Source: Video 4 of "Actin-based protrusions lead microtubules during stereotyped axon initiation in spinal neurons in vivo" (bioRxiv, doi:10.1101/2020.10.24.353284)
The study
The authors label scattered cells in the spinal cord of living zebrafish embryos, film them from about 16 hours post fertilisation as they become neurons, and ask where and how the axon first forms.

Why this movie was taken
It belongs to the part on the stage before axon formation, and looks at the apical process, which links a new neuron to the apical surface of the neural tube. In chick neural tube slices, the process is cut off from its end-foot (apical abscission). The neuron of interest (asterisk) carries a fluorescent membrane marker, shown in green; neighbouring cells may also be labelled. The exact construct and genotype are not stated for this movie. No drug treatment is mentioned. Single panel, dorsal view, maximum projection of a confocal z-stack. The solid vertical line at the left marks the apical surface; arrowheads mark the tip of the apical process. Printed clock 0 to 372 min over 63 frames (about 6 min per frame). Scale bar 10 µm.

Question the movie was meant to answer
What happens to the neuron's apical process and its tip over time, and does any piece separate from the cell?

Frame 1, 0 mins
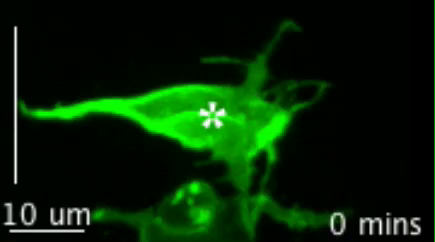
The starred cell is a newborn spinal neuron that still spans the neural tube wall, held at the apical surface by a thin process while its cell body lies toward the basal side. The membrane marker outlines one continuous process from the soma to the apical line, about 15 µm long, ending in a small, slightly hooked tip that is probably the end-foot. I see no gap or constriction that would suggest a piece is about to separate.

A neuron inherits this attachment from the neuroepithelium, where adherens junctions, backed by actin, hold end-feet together around the lumen. To leave, it must release that hold. In chick neural tube, actomyosin constriction cuts the process and leaves the tip behind, with loss of N-cadherin and of apical and ciliary membrane from the cell. The alternative is that the junctions let go and the whole tip is withdrawn. This movie can tell these apart by whether membrane stays at the apical surface, though it cannot show junctions or myosin.

The basal side is already active: thin, branched protrusions extend from it, several along the tube's length, as known for zebrafish spinal neurons before axon formation. Some fainter ones may belong to labelled neighbours overlapping in the projection. None can yet be called an axon.

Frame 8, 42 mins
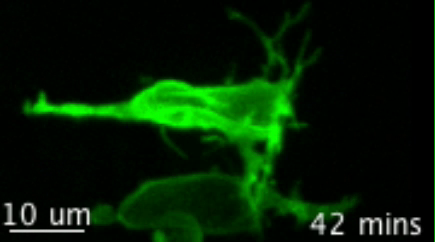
The neuron keeps its apical process while it goes on exploring at the basal side. The tip drew back from the apical line by about 1 to 2 µm by 24 min, then recovered much of that distance, so this is fluctuation and not yet sustained withdrawal. The process stays continuous, with no membrane stranded beyond the tip, and short spikes now project near its end. Probably the end-foot is being remodelled while still anchored, although the projection cannot show whether its junctions are intact.

The basal protrusions turn over fast: long thin ones beneath the soma at 6 min are mostly gone by 12 min, and by 42 min fine branched ones extend both ways along the tube from a shared basal edge. Such turnover suggests actin-based searching without a stabilised axon.

From 24 min two rounded outlines overlap in the soma region. They could be membrane folds or a second labelled cell, so not every protrusion is safely assigned to the starred neuron.

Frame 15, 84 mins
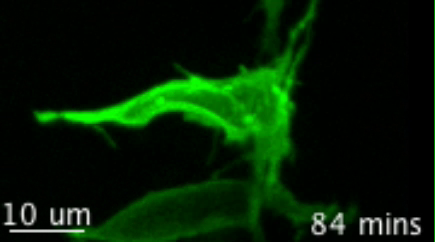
The neuron's apical process is thinning, and its end may be getting ready to separate. It thickened briefly at 54 min, then formed a neck behind a small knobbed tip by 66–72 min. At 84 min this is a short pinch about 3 µm behind the tip, but the membrane bridging it is still more than half as bright as the strand, so the process is clearly continuous. The tip also slipped about 1 to 1.5 µm from its 42 min position, most of this by 72 min, and up to half of that may be tissue movement. Local pinching is what actomyosin-driven abscission would produce, as in chick, but the thinning could reverse or be simple stretching; no piece has separated yet.

The two overlapping outlines in the soma region give way to one long, arched profile, with a broader basal end. Probably the cell body is being reshaped toward the basal side, or an overlapping cell shifted.

Short spikes along the soma and process come and go between frames, while basal protrusions persist along the tube in both directions, still without one clear axon.

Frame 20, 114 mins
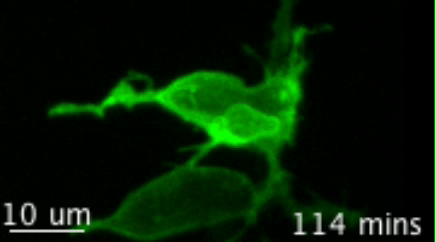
The neuron keeps its apical tip on the process, and any withdrawal so far is small and uncertain. The tip moves about 2 µm basally in 30 min without the earlier rebound, but the cell's basal edge and a dim labelled band beside it move about 1 to 1.5 µm the same way, while the neighbour's soma shows no net shift. Part of the step is therefore probably tissue movement. The pinch did not cut through: at 96 min it was at its thinnest, a small knob on a longer neck about half as bright as at 84 min, and by 102 min the neck had evened out and refilled. A second short constriction just behind the tip at 108 min was also transient. This weakens my suggestion that separation was near. No labelled membrane is visible beyond the tip, although a very small or dim remnant could be missed.

The process also empties: its broad, soma-like base narrows as the cell body rounds up basally, leaving a thin, irregular strand with a small sheet and a looped filopodium at 114 min. Probably the soma is settling basally.

A smaller rounded outline beside the soma, preceded by a bulge at 108 min, may be a lobe or an overlapping cell. Basal and lateral filopodia keep turning over, without a clear axon.

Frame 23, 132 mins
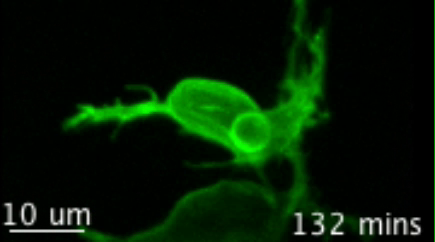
The neuron is condensing its apical process while keeping the tip, and labelled membrane still shows no separated piece. The sheet and ragged spikes seen at 114–120 min have been gathered into a compact, bristly strand, now about 14 µm from tip to soma, at most 1 µm shorter. The tip holds until 120 min and then moves about 2 µm basally, but the basal edge and a neighbour shift by a similar amount. Tissue movement or drift therefore probably explains much of this step, and it is weak evidence for active withdrawal.

The soma, creased by folded or internal membranes at 120 min, becomes a smooth ellipsoid. Beside it, the irregular rounded outline turns into a smooth sphere about 5 µm wide, suggesting membrane under even tension. A large vacuole, a long-lived bleb or an overlapping cell fragment could all fit; typical blebs retract within minutes.

Basally, a broad sheet feeds protrusions both ways along the tube, now forked on one side, without a clear axon.

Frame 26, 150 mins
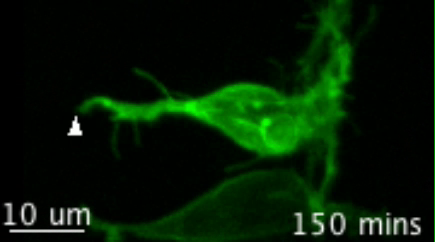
The neuron re-extends its apical process slightly while reshaping its membrane, so there is no withdrawal in this interval. The tip advances about 2 µm apically by 144 min while the neighbour and basal edge hold still, which is real extension. It then appears to jump about 3.5 µm basally by 150 min, but the whole field, neighbour included, shifts by about 3 µm in that one step because the recorded area was repositioned, so at most about 0.5 to 1 µm belongs to the cell. Measured against the sphere, the process is about 2 µm longer than at 132 min.

Triangular sheets along the process at 144 min give way to a thin hooked tip and fine filopodia by 150 min. The strand stays continuous, with no labelled membrane left beyond it.

The soma loses its smooth ellipsoid outline and becomes a creased spindle tapering into the process, probably under changing tension. The sphere now lies within this outline, its rim dimmer except for a bright apical-side patch. Its persistence argues against a typical bleb, but not against a vacuole or overlapping cell fragment. Basal protrusions still run both ways along the tube, fringed with filopodia, without a clear axon.

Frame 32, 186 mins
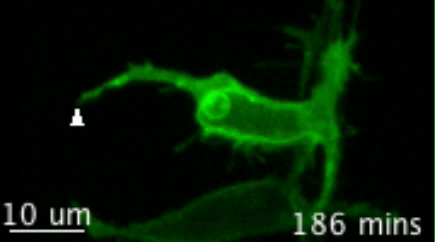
The neuron keeps its apical process and rearranges its cell body instead. The tip stays within about 1 µm for 36 min while the strand passes through ragged sheets and a branched spike at 168–174 min, then smooths into a slack-looking arch by 186 min. The process is still about 15 µm long, and most of the tip's earlier displacement was shared with the surrounding tissue, so the neuron may still be held at or near the apical surface. A stalled free tip would look similar. The process remains continuous, with no labelled remnant beyond it.

The soma changes from a spindle to a blunt cylinder, with the process leaving its shoulder. The sphere shrinks from about 5 to about 3 µm wide and, between 162 and 168 min, appears about 6 µm more apical, then stays at the soma's apical end. A dim area, probably the nucleus, ends up basal to it. Two small rims lie side by side at 168 min, so the sphere may have moved, divided or been replaced between frames. An internal vacuole or large endosome is now more likely than a bleb, although overlap in the projection remains possible.

Basally, the arm pointing away from the labelled neighbour thickens into a filopodia-fringed, growth-cone-like swelling by 186 min. The opposite arm persists, so I would not call an axon yet.

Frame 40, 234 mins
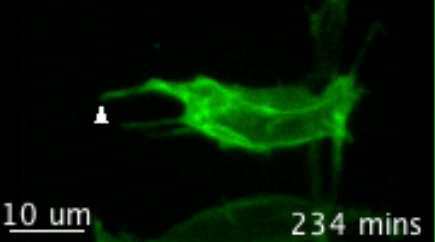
The neuron begins its first clear withdrawal of the apical process, which now shortens by about 4 µm. The tip moves about 3 µm basally, gradually between 186 and 210 min and then again between 216 and 222 min, while the neuron's basal edge and a dim band beside it barely shift, so drift cannot explain it. The soma's apical end also advances slightly, absorbing the base of the process. The tip stays hooked and almost still from 204 to 216 min, then straightens, perhaps as a lingering tether yields. No labelled membrane remains beyond it, favouring withdrawal of the tip over abscission. A dim speck appears at 222 min off the flank of the soma, more than 10 µm from the tip. It moves several micrometres by 234 min, so it is not an end-foot left in place, but its origin was not seen.

The sphere shrinks, concentrates its rim into one bright patch by 204–210 min, and leaves small bright bodies by 228 min. This supports an internal vacuole or large endosome collapsing or breaking up.

Long filopodia reach apically from the soma at 210–216 min, are absent at 222 min and are back by 234 min, so they are repeatedly remade. Basally, the growth-cone-like swelling noted at 186 min thins and shortens, so it was not a stable axon.

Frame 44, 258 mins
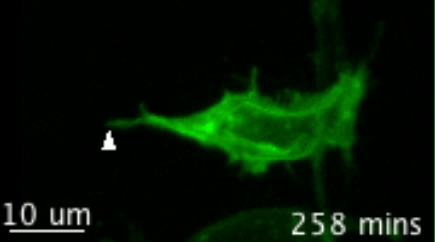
The neuron stalls its withdrawal and reshapes the apical end of its soma. The tip wavers basally and apically by about 1 µm, no more than the basal edge does, so there is no net retraction. It does swing nearly 4 µm along the tube, about 2 µm of which the neighbour shares. The process stays continuous, with no labelled remnant beyond it. The dim speck beside the cell wanders about 10 µm back toward the soma between 240 and 258 min, again unlike a piece held at the apical surface.

The soma's blunt shoulder becomes a cone, so the thin strand shortens from about 11 to 5 µm as its base broadens while the tip holds. Bright folds at 246 min condense into a patch at the process base by 258 min. This could be endosomes or other internal membrane gathering there, or simply overlapping folds.

The long apical filopodia are gone by 240 min. Others, and small ruffles, replace them along the flanks.

The basal arm toward the neighbour shrinks to a stub while the apical process is still out. In other zebrafish spinal neurons, two long Delta-bearing basal protrusions also usually retract before the apical process detaches, in 19 of 24 cells (PMC6584357). A dim straight band persists and crosses the soma; it probably belongs to another cell, so earlier notes may have overstated this neuron's persistent basal arms.

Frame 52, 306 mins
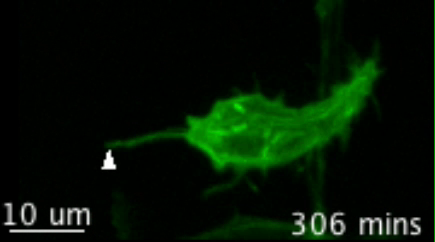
The neuron still holds its apical process without net withdrawal, while it reorganises its basal end. The tip stays within about 1 µm along the apical-basal axis for 48 min, despite some sideways slip, partly shared with the neighbour. The strand lengthens from about 5 to 10 µm because its cone-shaped base is drawn back into a blunt soma, so strand length alone is a poor measure of retraction. Ragged side branches at 264 min are lost by 276 min. The process stays continuous, and the dim patch appearing near the neighbour lies too far from the tip to be a convincing remnant.

Bright bodies gather at the process base until 282 min, then give way to folds and short rods across the soma, perhaps mobile endosomes or membrane creases.

Basally, the two-cornered foot, briefly a flat bright edge at 288 min, becomes one thick, filopodia-fringed arm curving away from the neighbour by 306 min. This could be a nascent axon, but the earlier swelling on that side collapsed, so it must persist first.

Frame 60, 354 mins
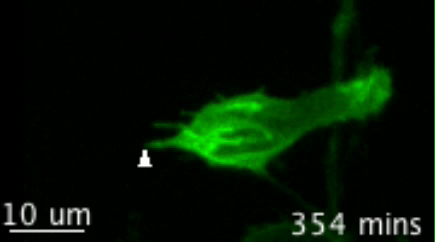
The neuron abruptly shortens its apical process after holding it nearly still. The tip wavers by 1 to 2 µm until 348 min, when it is hooked and the strand bent. By 354 min it has moved about 4 to 5 µm basally in a single step, while the dim band crossing the neuron shifts less than 1 µm, so drift cannot explain it. A sudden pull-in after a long stall would fit a tether giving way, but retraction of a slack, free tip is also possible. No labelled membrane is left at the old tip position, which further favours withdrawal over abscission. The strand has thin companions: it looks double at 318 min, and a parallel filopodium present at 348 min reaches nearly as far as the tip by 354 min, so the two could be confused.

Bright streaks gather near the process base, perhaps folds or internal membrane.

Basally, the arm survives but loses its turn. A round notch beside its neck at 318 min is a closed, thin-rimmed ring about 6 µm wide at 324 min. Its interior is dim but above background, so a thin-walled bleb fits better than an open loop, and it is gone by 330 min. The foot is then a bar along the tube, and by 336 min a thick, blunt stalk with a bright end. This could be an axon precursor, but its direction is not fixed.

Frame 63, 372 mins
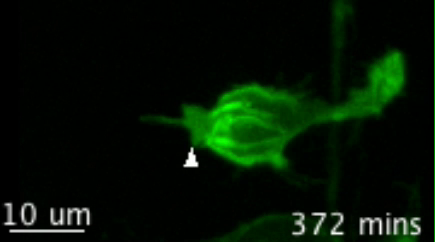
The neuron has now drawn the thick part of its apical process into the soma. By 360 min the marked tip sits at the cell body's apical edge, about 5 µm more basal, and stays within about 1 µm of there. A thin filopodium, 4 to 7 µm long, still projects apically. It shortens by 366 min and regrows by 372 min, so it behaves like an exploratory filopodium more than a fixed tether. It could be the old process's thinned remains or the parallel filopodium. A dim sheet spreads at its base by 372 min. To the end of the movie, no labelled piece is seen separating, which favours withdrawal over chick-like abscission, although a tiny remnant could be missed.

Basally, the thick stalk narrows sharply behind a paddle-like end that bends and extends about 2 to 3 µm along the tube, away from the neighbour. Its filopodia splay by 366 min, then consolidate. This is the best candidate yet for an axon with a growth cone, but the movie ends before its stability can be tested.

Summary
A newborn spinal neuron must release its hold on the apical surface, where junctions anchor its end-foot, before it can settle basally. This neuron spans about 15 µm to that surface at 0 min, and its tip fluctuates until about 72 min. A neck behind the tip is thinnest at 96 min and refills by 102 min. The tip then lies several micrometres more basal by 150 min, but most of that shift is shared by the tissue in view, and the process is still about 15 µm long at 186 min. The first clear withdrawal, about 3 µm, comes between 186 and 234 min. The tip then stalls until 348 min and is pulled in abruptly by 354–360 min, leaving a thin filopodium that is still there at 372 min.

Meanwhile the soma reshapes repeatedly and filopodia turn over throughout. Basal protrusions extend along the tube in both directions, although some belong to other cells. In other zebrafish spinal neurons such paired protrusions are transient, carry Delta and usually retract before apical detachment (PMC6584357); here too the arm toward the neighbour is lost before the final pull-in. A swelling at 186 min collapses; a later arm ends as a narrow stalk with a paddle-like tip, a candidate axon at 372 min. Changing actomyosin tension probably drives much of this, but it was not imaged.

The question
The movie answers this partly. The process is drawn into the soma, clearly seen by comparing 0, 186, 234, 348, 354 and 372 min. Its tip ends roughly 23 µm basal of its starting position, of which about 10 µm is shared by the whole field; the remaining 13 µm or so is close to the original length of the process. The apical line is drawn only at 0 min, so the moment of release cannot be read directly. I see no labelled piece separate: the neck recovers by 102 min, and no membrane stays behind after the abrupt pull-in at 348–354 min. A dim speck off the soma's flank from 222 min wanders too far and lies too far from the tip to be an end-foot left in place, but its origin was not seen. This favours withdrawal with the tip over chick-like abscission. It cannot exclude a very small or dim remnant, or loss between the 6 min frames. The membrane marker also cannot show when junctions release or whether apical proteins stay with the tip.

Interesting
1. The neck behind the tip pinches from 66 min, is thinnest at 96 min, then refills. This could be a failed or reversible abscission-like constriction, or simple stretching. Confidence is low. Faster imaging of myosin and actin with membrane, plus acute myosin inhibition, would test it.

2. A membrane-rimmed sphere about 5 µm wide forms around 126–132 min. A sphere about 3 µm wide lies at the soma's apical end by 168–186 min, then shrinks further and gives way to small bright bodies by 228 min. It could be a vacuole or large endosome that recycles membrane, or an engulfed fragment. I am moderately sure that it is internal, but unsure of its identity and whether it is one body throughout. Single z-slices, endosome and lysosome markers and a second-colour label in neighbours would distinguish these.

3. The last apical pull-in, at 348–360 min, falls close to the basal arm's change from blunt stalk to narrow stalk with a paddle-like end. Release might free membrane or tension for outgrowth, or the two may merely coincide. Confidence is low with one cell. Timing many cells, and cutting the process early by laser, would test for a link.

